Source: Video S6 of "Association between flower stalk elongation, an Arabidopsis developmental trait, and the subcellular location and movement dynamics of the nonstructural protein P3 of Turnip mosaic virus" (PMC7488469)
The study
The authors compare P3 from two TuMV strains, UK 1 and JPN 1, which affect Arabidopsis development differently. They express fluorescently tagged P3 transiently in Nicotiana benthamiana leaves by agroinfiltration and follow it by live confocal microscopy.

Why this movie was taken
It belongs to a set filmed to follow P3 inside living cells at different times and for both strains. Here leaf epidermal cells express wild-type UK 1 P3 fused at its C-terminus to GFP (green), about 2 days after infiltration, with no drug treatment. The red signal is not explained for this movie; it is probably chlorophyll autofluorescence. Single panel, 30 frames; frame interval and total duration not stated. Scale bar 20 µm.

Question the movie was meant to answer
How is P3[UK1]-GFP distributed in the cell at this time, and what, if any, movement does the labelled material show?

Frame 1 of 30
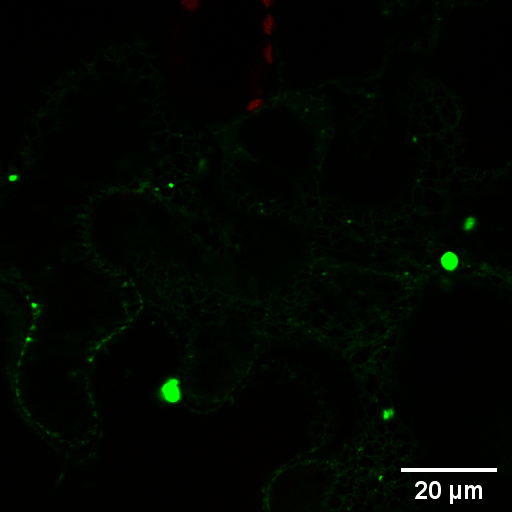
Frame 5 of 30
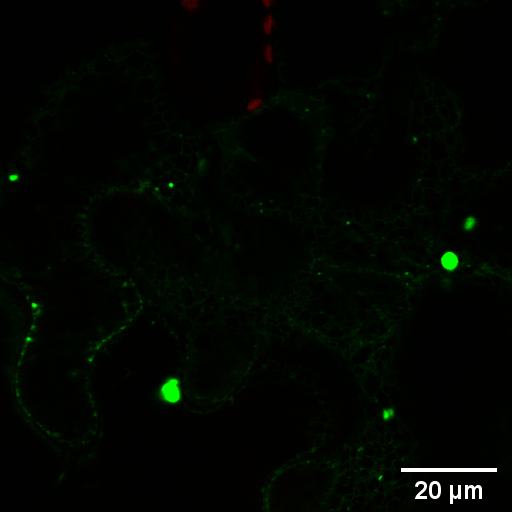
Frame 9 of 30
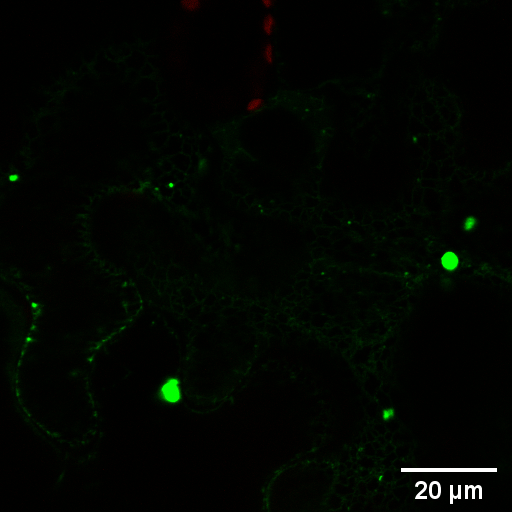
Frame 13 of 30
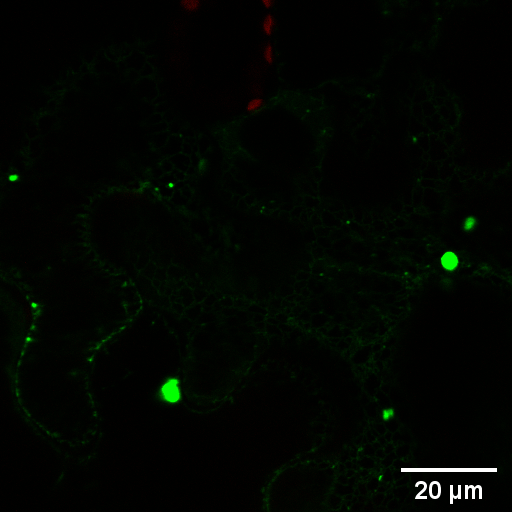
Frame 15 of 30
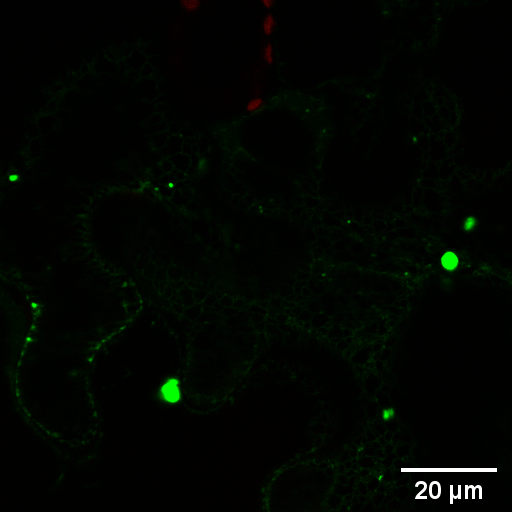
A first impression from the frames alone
The labelled system is almost arrested: inclusions, wall spots, chloroplasts and most ER polygons all hold position. Seen: the large inclusions, the beads along the lobed walls, the row of chloroplasts and most mesh polygons keep their places from first to last frame, and no punctum makes a long directed run. My notes measured about 90% of bright spots persisting here, against about 20% in two other 30-frame movies of the set. Established: actin and myosin normally drive vigorous ER and organelle motion in leaf epidermis. Inference: the frame interval is very short, or actomyosin is quiet in this field (a stressed cell, P3 load, or an undeclared treatment such as an actin drug). Because the movie was matched to its caption only by file order, the last possibility matters.

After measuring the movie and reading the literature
Viral protein P3 and its ER nearly motionless
In one movie, the green-tagged viral protein P3 and most of the membrane network it marks barely move from frame to frame, far less than in three untreated sister movies; the source paper already reports the loss of P3 movement, and why the network is still is untested.

The claim most needs the frame interval and a P3-free ER control; neither is available. Everything here is per frame, from one movie.

Leaf epidermal cells normally keep their endoplasmic reticulum in motion along actin, and P3 particles ride on it. In this movie that motion is nearly absent. Four of five measured inclusions shift by 0.05 µm or less over 30 frames, the fifth by 0.14 µm. Puncta move a median 0.057 µm net in 20 frames, against 0.54-0.91 µm in four sister movies, and 11 of 130 tracks exceed 1 µm within 5 frames, against 55 of 165 in S7. The mesh correlates 0.925 with itself 28 frames later, against 0.475 in S7 and 0.506 in S5. There is no drift or repeated frame. Matching the noise to S7 keeps the gap, and bright injected movers are detected.

Some measurements go the other way. Spot persistence is 63%, not 90%. Full-length tracks do not separate noise-matched main from S7, at 52% each. Only four of six regions are nearly frozen; the centre and right-centre slowly change shape. Still chloroplasts prove little, since those of S7 also stay put.

A short frame interval is the main technical rival. The whole field changes by about one S7 frame step, but the centre by about four, so an interval about seven times shorter could explain the centre, if not the rest without differences between cells. The paper gives 0.78 s for its tracking series but nothing for this file. An undeclared actin drug is less likely: the large aggregates match UK1 at 44 hours and the text on Video S6, and the presumed latrunculin movies look different. Against those, main is stiller than S9 but only marginally stiller than S8.

The best reading, inferred, is that ER remodelling is largely quiet in this field. Loss of actomyosin leaves just small ER oscillations, which fits the motion here. Whether P3, stress or mounting causes it is untested. The three movies without drug, S5, S7 and S12, all move.

The paper already says that at 2 days the aggregates are immobile and 'the high mobility was lost'. What remains is modest: the membrane itself is nearly still, so lost P3 mobility may partly be a state of the cell. Original time stamps, then an ER marker without P3 and an actin marker at the same age, would decide.

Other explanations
1. Short frame interval, about 20%. FOR: no interval given for S6; the centre mesh loses about 10% of its correlation over 28 frames, about what S7 loses in 4 frames, so an interval roughly 7 times shorter would suffice there. AGAINST: the other regions need much more (whole field loses 4.6%, about one S7 frame step), though a natural difference between cells could account for that; Fig. S3 states 0.78 s for both tracking series, but I could not match Fig. S3 to the opened movie. Main is cleaner at equal grey level, which argues against a rushed scan, but gain could explain it.
2. Undeclared LatB or mislabelled file, about 10%. FOR: about as still as S8. AGAINST: large aggregates match UK1 at 44 hpi (Fig. 1h, j) and the text on Video S6; S8 and S9 look different.
3. Quiet ER from stress or mounting, not P3: not separable from a P3 effect; within the 55% above, I give P3 as the cause 20% overall and other causes 35%. FOR: no P3-free control movie. AGAINST: S7 and S12, 2 dpi by the text, move, but these are other leaves.
4. Display, noise or duplicated-frame artefact, under 3%.
5. Only the P3 particles are stuck over a moving ER: contradicted in 4 of 6 regions; possible in part in the centre. About 12%.

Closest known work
Nearest: PMC7488469 (opened, source): same movie, same lost P3 mobility, LatB stops particle advance. Left as new: only that the ER mesh itself is nearly still per frame, in one field.
PMC7094074 (opened, passages): tobacco ER remodelling largely abolished without actomyosin, small oscillations remain; same kind of stillness, no viral protein.
PMC4591342 (opened, passages): myosin/MyoB dominant negatives slow organelles and inert viral inclusion bodies in N. benthamiana; different cause.
PMC6395764 (opened, one passage): ER analysis after LatB in tobacco; method only.
PMC4033215 (abstract only): myosin XI tails increase ER persistency.
PMC3656112 (abstract only): TuMV 6K2 vesicles need actomyosin; different protein.

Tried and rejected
Duplicate frames and drift: none in main; S8 is padded to 215 frames with 36 unique, which I used. Noise as the cause: rejected by noise matching to S7; not matched to S8 or S9. Full-length track fraction: dropped, equal in noise-matched main and S7. A first chloroplast centroid ranged 12 px, a crop and threshold fault; single chloroplasts range 0.5 px. Chloroplast stillness as evidence: dropped. Matching Fig. S3A to S5 by eye: failed. Searches for a viral protein arresting plant ER motion found none, in titles and abstracts only.

